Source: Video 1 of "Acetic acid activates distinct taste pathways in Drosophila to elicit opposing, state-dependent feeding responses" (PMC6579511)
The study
The authors test how adult Drosophila melanogaster respond to the taste of acetic acid, a product of fruit fermentation that can be both a calorie source and toxic, and whether hunger matters. They use behavioural tests of the proboscis (the feeding organ), genetic silencing of taste neurons and calcium imaging.

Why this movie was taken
It is an example of a test in which a taste solution is touched to the legs of one side only. One adult fly, food-deprived for two days with water available, is fixed on its back with myristic acid, with all legs left free. A small piece of Kimwipe (tissue) soaked in 5% acetic acid is applied to the left or right legs, alternating; the methods specify the forelegs. Four trials are shown, two on each side. Genotype is not given for this movie, probably the wild-type strain 2U; assays generally used 3–6 day-old mated females. Single greyscale view, no fluorescent marker. Frame interval and scale are not given.

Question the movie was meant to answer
How does the fly, including its proboscis, respond to each touch, and does the response depend on the side touched?

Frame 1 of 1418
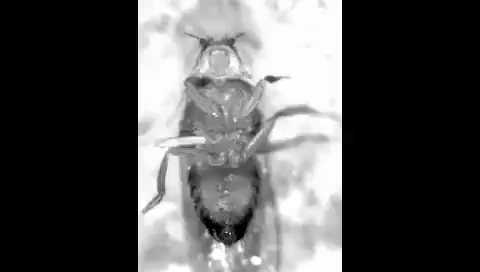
The system here is a taste-to-feeding reflex. Bristles on the fly's tarsi house gustatory receptor neurons, whose axons enter the ventral nerve cord, some continuing to the subesophageal zone of the brain. There, circuits weigh appetitive input (sugar-sensing cells) against aversive input (bitter-sensing cells) and drive the motor neurons that unfold the proboscis: rostrum, haustellum and labellum. Hunger is known from other work to raise sugar sensitivity and dampen bitter signals. Acetic acid is an ambiguous cue, both calories and toxin, so this two-day-starved fly tests which drive wins. Touching only one side's forelegs also asks whether the brain keeps track of where the taste came from, since proboscis muscles on the two sides could be driven unequally.

The fly is now at its unstimulated baseline. It lies ventral side up, with head, leg-bearing thorax and abdomen aligned, and no tissue is touching a leg. The forelegs are folded at the front of the thorax while middle and hind legs spread sideways, free to move. No extended proboscis projects from the head, so it is probably retracted, although the pale, poorly resolved mouthparts limit certainty. A single frame cannot show whether the legs are still.

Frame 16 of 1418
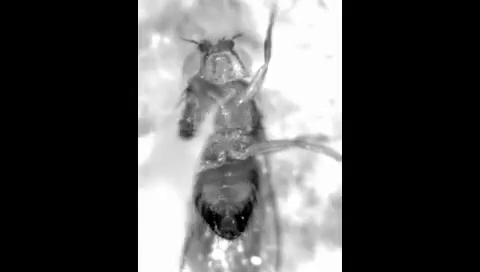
The fly's taste input is probably just beginning: the soaked tissue reaches its anatomical right side (ventral view, assuming the image is not mirrored), covering the middle and hind legs and ending against the thorax near the foreleg base. Foreleg tarsal contact, where the key taste bristles sit, is not clearly visible.

The leg motor circuits are already active. The right foreleg swings forward beside the head and then across the mouthparts as the tissue closes in, while the untouched left foreleg sweeps repeatedly and ends stretched past the head. That movement began before the tissue reached the body, so it may be spontaneous searching or struggling rather than an acid response. The left middle and hind legs soon settle outstretched.

By the end, the head has tilted and the mouthpart region has changed outline, but no proboscis projects. This could be an early lift of the rostrum, but the abdomen shifts too, so pressure on touch-sensitive bristles and simple pushing are equally plausible.

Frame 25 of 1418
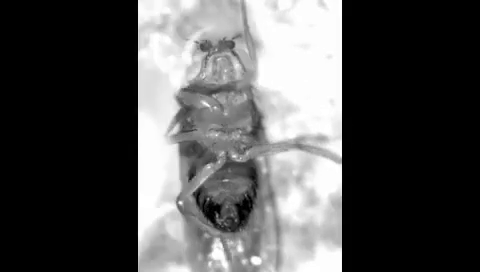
The first touch shifts from the body toward the right foreleg, and the proboscis has not extended: the tissue leaves the thorax and abdomen, but a pale edge of it now lies beside the right side of the head, so contact is moving forward rather than ending. The mouthparts keep their compact outline and no haustellum projects. Any acid signal from the right legs has therefore not yet visibly driven the proboscis motor neurons. Tarsal contact may have been weak or brief, aversive input may inhibit, or drive may still be building; it is not evidence that the fly rejects acetic acid.

The legs, by contrast, respond strongly. The right foreleg reaches outward, sweeps beside the mouthparts, then folds across the front of the thorax. Once uncovered, the right middle leg bends back toward the body and the right hind leg flexes until its distal part lies along the abdomen. Local ventral-cord reflexes triggered by touch probably contribute, though release from the tissue may simply let these legs move. The untouched left foreleg also retracts and re-extends, while the outstretched left legs behind it stay still, so this is not purely a one-sided reflex.

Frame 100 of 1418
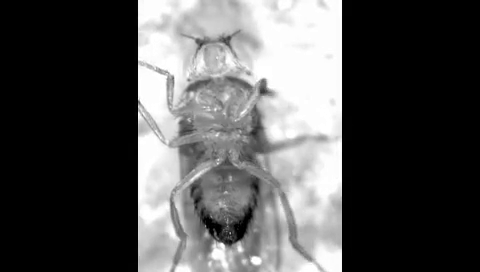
The starved fly now tastes acid with its right foreleg and answers with the first clear proboscis extension, directed toward the touched side. The right foreleg and middle leg stretch outward. The foreleg's tarsus reaches the pale tissue edge, which then drifts outward until it leaves view, and the foreleg holds almost still, so contact with the tarsal taste bristles is likely, though its tip is soon out of sight.

After a delay, the mouthparts broaden once and shrink back. Then a bright, pale structure projects over the right antennal base and stays out across several views (frames 73–88), while the left base remains exposed and nearly in place. A head tilt alone would move both antennae, so this is most likely the rostrum lifting and the haustellum swinging rightward; the bright end may be the labellum. In other flies, sucrose on one leg draws the proboscis toward that side, and activating the haustellum extensor motor neuron MN2 on one side bends it that way [PMC5315463], so acid from one leg probably drives the two sides unequally. By the end the proboscis has dropped back and both antennal bases are visible, though the mouthparts are not fully compact.

The untouched left foreleg is restless: it crosses the mouthparts, folds and reaches past the head. The right hind leg flexes and re-extends, and late on the left hind leg swings back beside the abdomen. Struggling or wiping therefore accompanies the extension. The abdomen uncurls, perhaps as the fly relaxes.

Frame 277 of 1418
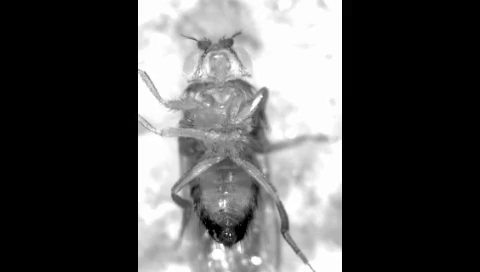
The fly's feeding drive fades and it gradually quiets, although its right foreleg still reaches toward where the tissue left view. That leg stays outstretched with its tip out of sight, so continued acid contact is likely but not shown. The proboscis does not project over an antennal base as before. Instead the mouthparts broaden briefly several times, most strongly near frame 187, when the pale region reaches both antennal bases without a clear lean, then become compact. These are probably partial rostrum lifts, with appetitive drive adapting or being suppressed; neck muscles pitching the head may contribute.

The larger broadening coincides with the left foreleg reaching outward beside the head. The left foreleg then sweeps across the mouthparts, as it also does earlier in the interval, and the left hind leg swings outward and back. Wiping or struggling fits these movements. Afterwards the left legs fold back and mostly hold still, while the right foreleg slowly lowers outward.

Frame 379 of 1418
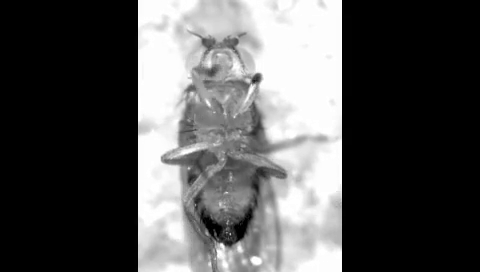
The fly's first foreleg contact probably ends now, and a bout of struggling follows. The right foreleg gives up its long outstretched posture early in the interval, as though the tissue out of view had been taken away, and the legs on both sides start moving together. Both forelegs reach forward beside the head, fold at different times, reach forward together again and end folded. The right foreleg's last fold lies over the edge of the mouthparts. Both hind legs swing forward and then extend, after which the left one folds and the right one crosses under the abdomen; the right middle leg flexes. With no tissue visible, ventral-cord circuits are probably driving searching or struggling, as in a fly with no ground under its feet. The samples are too sparse to show a walking rhythm.

The left middle leg alone stays outstretched, perhaps stuck or impaired, so its stillness is poor evidence of sidedness.

The proboscis stays retracted, with compact mouthparts and exposed antennal bases even as the legs thrash. Leg activity therefore does not by itself trigger extension, a useful control for the extension seen earlier toward the right. The head shifts slightly at the end.

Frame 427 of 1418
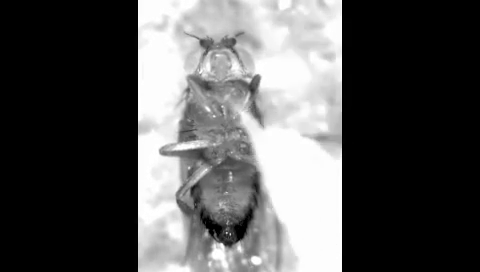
The fly settles into a quiet posture just before the second touch, this time on its left side. The right foreleg's distal part leaves the edge of the mouthparts early on, and the right hind leg slowly flexes until its distal part tucks in beside the abdomen. All visible legs then hold nearly still, so the bout of struggling has ended and any response should be easier to separate from spontaneous movement than in the first trial.

As the tissue arrives, it hides the tip of the left middle leg, which does not withdraw; this fits a stuck or impaired limb, though the tissue may only overlie it. By the end the tissue hides the left middle and hind legs and reaches the thorax near the foreleg base. The left foreleg stays folded, and contact with its tarsal taste bristles cannot be confirmed.

The mouthparts remain compact and the proboscis retracted. Contact is probably too recent to judge whether acid will drive extension; the approach alone evokes none.

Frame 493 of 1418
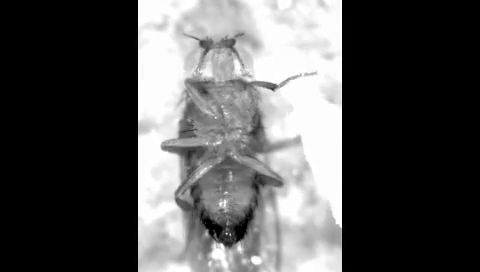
The fly now appears to receive left foreleg taste input and, at the end, starts to move its mouthparts. As the tissue draws back from the body, the left foreleg unfolds and stretches out to it. Its tarsus lies along or over the tissue, so contact with the taste bristles is much more likely here than in the first trial. The leg slowly lowers, then flexes at a joint as its distal part lifts. The left middle leg stays outstretched, its tip still meeting the tissue.

The proboscis stays retracted through most of this contact. Only at the end do the mouthparts lose their rounded central outline and become a longer, streaked column reaching the antennal bases. The antennae and rear head border barely shift and the other legs stay nearly still, so neck pitching or struggling explains this less well than before. It is probably the rostrum lifting at the start of an extension, perhaps as acid drive builds past threshold, but no haustellum clearly projects yet and no sideways bias is evident.

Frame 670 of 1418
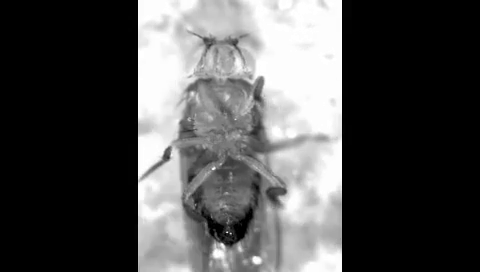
The starved fly now extends its proboscis again and again toward its touched left side while its left foreleg holds the tissue. A pale structure projects over the left antennal base and drops back in at least nine separate bouts (frames 496–625), and in the furthest it passes well beyond the antenna, with a bright end that is probably the labellum. The right base is never covered by it. The right antenna shifts only slightly and keeps its new position after the proboscis drops back, so head tilt does not explain the projection. One-sided leg taste is known to direct extension toward the stimulus [PMC5315463], so unequal drive to the two sides' proboscis muscles, reversed from the first trial, is the likely cause.

The repeated extension and retraction suggest appetitive drive that keeps crossing threshold but is not sustained, perhaps because the labellum reaches no food or because aversive input cuts it off. The bouts stop while the left foreleg is still held out, so drive fades before contact ends. Touch by the tissue could contribute as well as acid.

Between bouts the untouched right foreleg sweeps across the mouthparts and toward the left; in most extended views it lies to the side of them. This may be wiping, pushing or struggling. The right middle leg and both hind legs also extend. Once the tissue leaves, the left foreleg and hind leg flex and the mouthparts are low again. The left middle leg stays outstretched, so adhesion to the tissue does not explain its posture.

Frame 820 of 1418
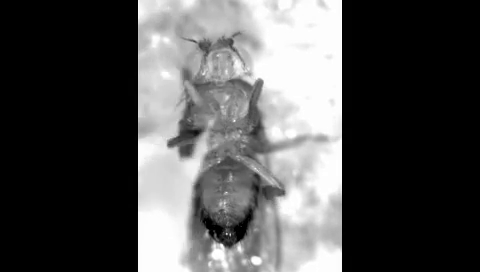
The fly rests quietly, then receives its third touch, on the right side, and so far it answers with its legs rather than its proboscis. For most of the interval the legs hold almost still, apart from small early adjustments of both hind legs, and the mouthparts stay compact. The movement around the second touch has therefore died away, leaving a much cleaner baseline than the first trial had.

As the tissue arrives, the right middle leg loses its outstretched outline, by flexing or by being covered, and the tissue then hides the right hind leg. The right foreleg swings from its fold across the thorax to point outward beside the head, toward the tissue. Touch-driven ventral-cord reflexes or a direct push could explain this; its tarsal contact is not resolved. The left hind leg's distal part also draws in, so the response is not strictly one-sided.

The head tilts slightly, probably from pressure on the body. The antennal bases stay exposed and the proboscis retracted, so touch alone has not triggered extension, though contact is too recent to judge the acid.

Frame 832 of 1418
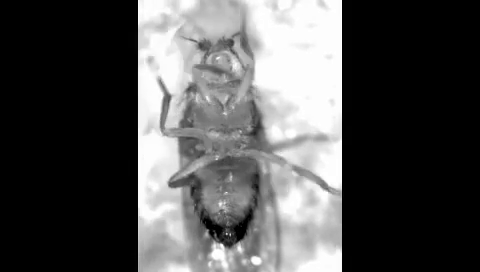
The third touch recruits legs on both sides without a clear feeding response. The right middle leg acts first, stretching out across the tissue; it was therefore probably flexed, not simply covered, in the last note. As the tissue draws back from the body, that leg bends forward with its distal part toward the tissue, the right hind leg reappears flexed, and the right foreleg reaches past the head. The left foreleg then unfolds forward and the left hind leg kicks outward, while the right foreleg folds across the mouthparts. This order suggests touch or acid input spreading through intersegmental and crossing ventral-cord pathways, though a general struggle, or pulling by the tissue, could look similar. The left middle leg again stays put.

Right foreleg contact with the tissue remains unproven. At the end the central mouthparts become rounder and brighter while the antennae hold position, possibly an early rostrum lift, but the foreleg overlies them and no haustellum or sideways bias is visible.

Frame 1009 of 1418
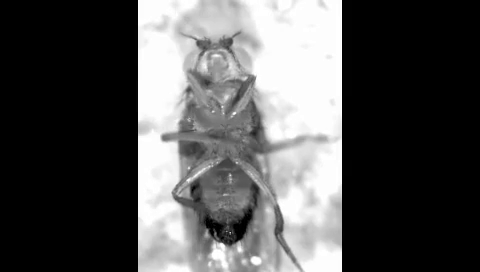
The starved fly now tastes acid with its right foreleg and extends its proboscis toward that touched side three times. The right foreleg first sweeps and refolds, then stretches outward until its tarsus meets the tissue, where it stays almost still while the middle leg reaches the same way and then swings outward. The mouthparts stay compact until this contact settles. Soon afterwards a pale structure projects over the right antennal base while the left base stays exposed (frames 904–907), and two smaller rightward extensions follow (919–922 and 946–949), each dropping back in between. The left antenna barely shifts and the left foreleg is clear of the mouthparts in the first extension, so neither head tilt nor a leg explains it.

The side has reversed from the second touch, as expected if each foreleg's taste input drives the proboscis muscles more strongly on its own side. The bouts are fewer and smaller than at the second touch. They stop while the right foreleg still holds the tissue, which fits drive that fades or is suppressed. The haustellum and labellum are not separately resolved.

The left foreleg sweeps beside and over the head between bouts. After contact ends, both forelegs fold and the right hind leg, which had extended, flexes.

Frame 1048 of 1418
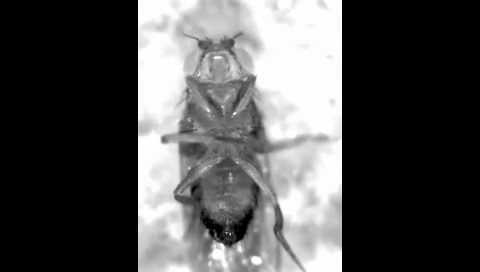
The fly returns to quiet rest after the third touch, with no new taste input. The right foreleg finishes folding: its distal part, which lay against the rear edge of the head, draws back alongside the upper segment early in the interval and then stays there. Both forelegs now make a nearly symmetrical V across the front of the thorax. The other legs hold almost still, so the ventral-cord leg circuits have probably dropped out of the bout of struggling that accompanied the touch.

The proboscis stays retracted, with compact mouthparts and exposed antennal bases; the head settles only slightly, probably as the foreleg moves clear. Some acid may remain on the right tarsal bristles, but if so it is not enough to sustain visible proboscis drive. This calm gives a clean baseline for the fourth touch, though the quiet alone cannot show whether the earlier mouthpart movement was caused by taste.

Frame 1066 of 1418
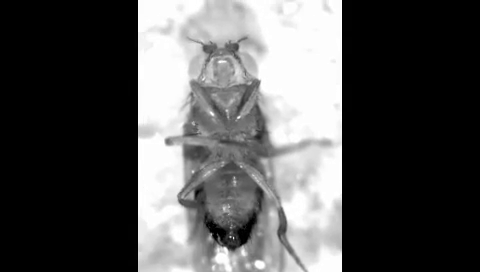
The fly stays at rest, with its feeding and leg motor circuits quiet and no new taste input. The forelegs keep their folded V across the thorax, the other legs hold their joint angles, and the mouthparts remain compact with the proboscis retracted. At the end, head, body and legs shift together along with the marks around them, so the mount or camera moved rather than the fly.

A brief dimming early in the interval, strongest along the fly's left side, was probably the experimenter's hand or tissue shading the light before the fourth touch. The fly shows no visible leg, antennal or mouthpart reaction to it, which weakly suggests that a passing shadow alone does not start struggling or proboscis extension. The baseline is therefore still clean. Any residual acid on the right tarsus is not producing visible proboscis drive.

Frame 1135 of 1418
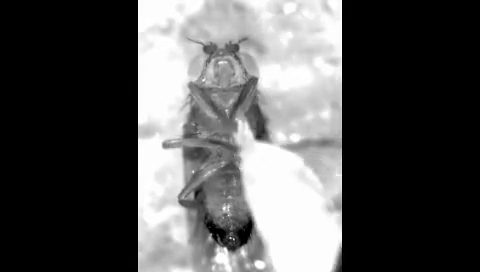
The fly now receives its fourth touch, on the left side, but neither its feeding circuits nor its leg circuits have produced a clear response. It stays still until the tissue arrives. The tissue then covers the left hind leg and much of the middle leg and presses onto the thorax beside the folded left foreleg. Its tip reaches the base of the V made by the forelegs, where it may touch the left tarsus, but contact with the taste bristles is not resolved.

The small shift of both forelegs and of the right middle leg coincides with a slight shift of the body, so pressure probably moves them passively. No foreleg unfolds, unlike at the start of the third touch, and the right hind leg keeps its flexed posture.

The mouthparts stay compact and the proboscis retracted. Mechanical contact alone is again insufficient for extension, as at the second and third touches. Because the earlier mouthpart movements came only after a delay, this early quiet does not rule out an acid response.

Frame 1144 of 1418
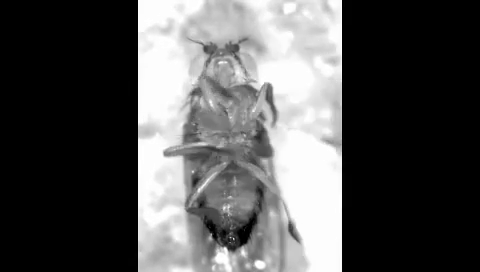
The fly's leg motor circuits now respond to the fourth touch, ending the early quiet, while its feeding circuits still do not. The untouched right foreleg acts first: it unfolds past the head while the left is still folded, sweeps across the mouthparts, then refolds against the rear edge of the head. Only as the tissue draws back does the left foreleg swing outward, its distal part bending down toward the tissue's leading end. The left hind leg, once uncovered, lies extended along the tissue's edge. At the third touch the touched side moved first, so this order suggests ventral-cord signals crossing the midline, or a general struggle, rather than a consistently one-sided reflex.

The left foreleg's tarsus may now meet the acid, but contact is unresolved. The mouthparts are compact again once the foreleg clears, with the proboscis retracted; the pale streak over the head was probably that sweeping leg. At the second and third touches, the candidate mouthpart movements came later, so a delayed response remains possible.

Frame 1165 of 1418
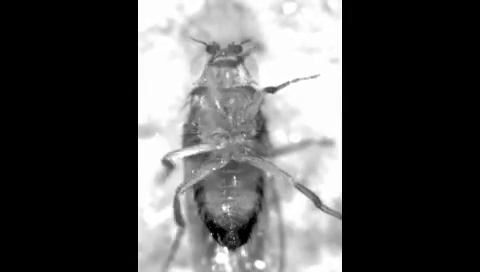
The fly now probably tastes acid with its left foreleg, but its legs still respond more clearly than its proboscis. As the tissue draws outward, the left foreleg straightens until its tarsus reaches it, then holds nearly still, as at the second touch. The left hind leg also stays extended.

The untouched right foreleg remains restless: it crosses the mouthparts, refolds behind the head, then repeatedly sweeps toward the left, with its distal part apparently ending beside the left antenna. Crossing ventral-cord signals could drive this reach or wipe, but struggling fits too, since the right middle leg bends and the right hind leg extends last.

The mouthparts twice briefly lose their rounded outline and form a pale column toward the antennal bases, the first time with the right foreleg folded clear. This may be an early rostrum lift, but no haustellum projects and neither antennal base is covered by pale tissue. The dark structure beside the left antenna is probably the crossing tarsus, which is easily told from the pale proboscis seen at the second touch.

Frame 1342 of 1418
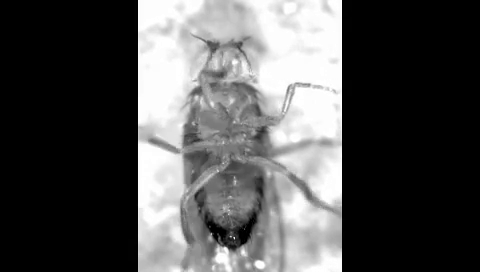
The starved fly now repeatedly extends its proboscis toward the acid-touched left side. The left foreleg bends at a joint but keeps its tarsus outstretched, almost still, though its contact with the tissue is hard to resolve. The mouthparts first broaden and lean leftward. Then a pale structure projects over the left antennal base while the right base stays exposed, and drops back, in at least five bouts (frames 1204–1315) with smaller leftward lifts among them. In several, the right foreleg points straight ahead beside the head, clear of the mouthparts, so it cannot be the projection. The right antenna stays almost in place, so head tilt is not the main cause.

Appetitive drive is probably crossing threshold repeatedly, with unequal drive to the proboscis muscles on the two sides, as at the second touch. The bright end may be the labellum, but its lobes are not resolved. The full extensions become rarer, only smaller lifts follow the last one, and the mouthparts are compact at the end with the foreleg still outstretched, fitting drive that fades or is suppressed.

The right foreleg goes on sweeping over the mouthparts and refolding between bouts, and the right middle and hind legs repeatedly bend and stretch while the left legs behind the foreleg stay nearly still, so struggling or wiping accompanies the feeding movement.

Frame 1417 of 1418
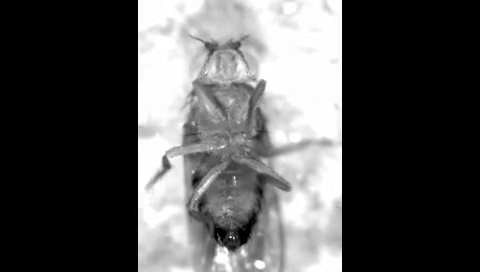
The fly now shuts down its response as left foreleg contact ends, and it finishes in quiet rest with the proboscis retracted. The left foreleg, no longer held outstretched, folds first. The right middle leg swings forward and back, both forelegs briefly point up beside the head, and the left hind leg flexes fully. This last bout crosses the midline, so ventral-cord circuits are probably driving general searching or struggling, perhaps as the leg loses its contact. Both forelegs then refold, and only the right middle and hind legs keep slowly flexing until nearly still. The left middle leg never moves, as before.

The mouthparts stay compact even with both forelegs raised, so leg activity again fails to trigger extension. Any acid left on the tarsus does not sustain visible feeding drive.

Across the four touches, the proboscis extended only while the touched foreleg was held out, each time toward that side: right, left, right, left. The extensions began after a delay and faded before the leg was released. That fits side-specific taste drive, but without a water control this movie alone cannot separate acid taste from touch.

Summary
Taste bristles on a fly's legs send signals through the ventral nerve cord to brain circuits that weigh appetitive against aversive input and drive the proboscis muscles. Hunger is known to shift that balance toward feeding [PMC9292995].

This two-day-starved fly began with its proboscis retracted. Each touch first met the body and evoked mainly leg movements; then the touched foreleg stretched out to the tissue and held still, and extensions followed. At the first touch (right) the proboscis projected rightward in one long bout (frames 73–88), then only partial lifts followed until the foreleg folded (about 290). At the second (left, from about 427) it projected leftward in at least nine bouts (496–625). At the third (right, from about 800) it projected rightward three times (904–949). At the fourth (left, from about 1120) it projected leftward in at least five bouts (1204–1315). Extensions stopped before the foreleg was released, and the fly finished at rest (1417).

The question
Yes, for this fly. The proboscis extended during all four touches, and each time over the antennal base on the touched side while the other base stayed uncovered by it. The untouched side's antenna moved little, so head tilt does not explain the lean. No such projection appeared between contacts, even while the legs thrashed. Early contact with the body also evoked none (16, 427, 820, 1135). One-sided sucrose also draws the proboscis toward the stimulated leg [PMC5315463], so sided motor drive is a reasonable cause. The movie has no water or dry-tissue control, so it does not show that acid taste, rather than touch or wetness, caused the extensions. Tarsal contact is partly out of view at the first touch.

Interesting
1. Extensions began roughly 20–60 frames after the outstretched foreleg reached the tissue, came in bouts, and stopped while it was still held out. Appetitive drive may build slowly, then adapt or be suppressed by aversive input; failure of the labellum to reach food could also end each bout. Confidence in the pattern is high, in its cause low. Timed contact in flies with sugar- or bitter-sensing neurons silenced would test this.

2. The foreleg on the untouched side often swept over the mouthparts between extensions, most at the two left touches. Crossing ventral-cord signals could drive wiping or reaching. Confidence is low, because similar movements occurred without contact. Comparing acid, water and dry tissue with leg tracking would separate wiping from struggling.

3. The left middle leg stayed outstretched throughout, even while the other legs thrashed. It may be injured or stuck in the fixative, which could bias left–right comparisons of leg movement; proboscis extension still occurred toward both sides. Confidence in the stillness is high, in its cause low. Gentle pinching, inspection after release and testing more flies would help.

